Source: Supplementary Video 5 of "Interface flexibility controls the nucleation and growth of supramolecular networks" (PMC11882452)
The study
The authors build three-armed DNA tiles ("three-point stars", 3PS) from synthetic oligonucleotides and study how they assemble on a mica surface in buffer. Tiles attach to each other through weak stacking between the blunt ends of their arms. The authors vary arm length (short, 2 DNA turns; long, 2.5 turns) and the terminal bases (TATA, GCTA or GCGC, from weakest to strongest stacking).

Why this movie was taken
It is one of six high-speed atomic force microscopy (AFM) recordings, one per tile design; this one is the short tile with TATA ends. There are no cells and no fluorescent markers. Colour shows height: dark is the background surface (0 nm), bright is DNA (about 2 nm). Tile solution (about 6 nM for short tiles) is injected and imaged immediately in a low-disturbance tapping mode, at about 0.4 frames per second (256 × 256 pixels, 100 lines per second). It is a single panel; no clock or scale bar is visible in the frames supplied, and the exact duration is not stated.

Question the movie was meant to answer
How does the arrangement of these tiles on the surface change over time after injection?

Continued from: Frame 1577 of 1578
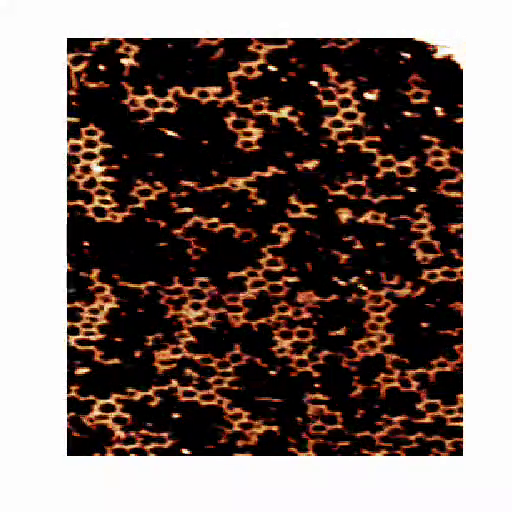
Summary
Short TATA-ended DNA stars adsorb to mica loosely enough to move, and join when the blunt ends of their arms stack. Each contact is weak, so assembly is a continuing balance of joining and breaking. Times assume 0.4 frames per second throughout.

The streaking in frame 1 was probably mostly unstable tip tracking; it cleared within about 10 s, and a first closed ring was visible by about 40 s. By about 8 minutes, short chains and occasional closed rings had formed on mostly bare mica. Between about 17 and 33 minutes, rings began sharing walls, opening and re-closing as they did so. From about 42 minutes, clusters merged, split and swapped chain segments, often within seconds to minutes. By about 52 minutes, multi-ring clusters were linked by short-lived bridges.

DNA-height area rose almost linearly, from about 2% of the field in the first minutes to 23% at about 65 minutes, consistent with continued adsorption. Closed rings rose from about 8 (frame 605) to about 80 (frame 1557). Large bare gaps remained. Shared walls and ring closure probably slowed tile loss, but no cluster became permanent.

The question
After injection, the arrangement in the watched field progressed from unresolved or scattered particles to chains and isolated rings (frames 205-405), fused-ring clusters (805-1005), then a branched, constantly remodelled network with small honeycomb patches (1245-1577). It did not become a field-wide lattice.

The movie answers the question clearly for this field's overall sequence, but only partly for mechanism and endpoint. Individual tiles are rarely resolved, drift and field shifts move clusters in and out of view, and dimming hides walls near frames 1385 and 1577. Frame 760 suggests that the watched field may not represent the whole surface. The network was still changing and gaining DNA when recording ended, so a later lattice cannot be excluded. Companion recordings of short GCTA and GCGC tiles show larger honeycomb patches, but coverage and timing differ, so this movie alone cannot show how end sequence or arm length matters.

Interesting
1. Frame 760 (about 32 minutes) shows a much denser surface with extended honeycomb patches: about 23% coverage and over 100 closed pores, against about 11% and 15 in the watched field, which stays full of ladders, branched strings and gaps. It is probably another area of the same mica, reached between field shifts. Adsorption may be uneven, or repeated scanning may keep the watched field sparse; newly entering strips were not consistently denser than long-scanned ones, which gives no support to rapid clearing by the tip. High confidence in the difference, moderate that it is the same sample, low in the cause. Test: compare scanned and unscanned areas at the same time, and vary scan interval.

2. Small-pored rings, some nearly four-sided, made up over half of closed rings in frames 605-805 but about a fifth by the end. Their number still rose, so they were outnumbered by larger rings, not eliminated. Strained rings may be less favoured under reversible stacking, although smearing also shrinks pores. Moderate confidence in the shift, low in the cause. Test: count ring sizes in replicate movies and compare GCGC ends.

3. The central patch lost about half its closed pores across its middle and regained them within about 2 minutes (frames 1329-1373), while its halves stayed joined along one row. Adsorbed neighbours may re-pair before dispersing, although tip forces could cause some breaks. High confidence that it re-formed, low that the same tiles re-paired. Test: vary tip force, and use height-tagged tiles.

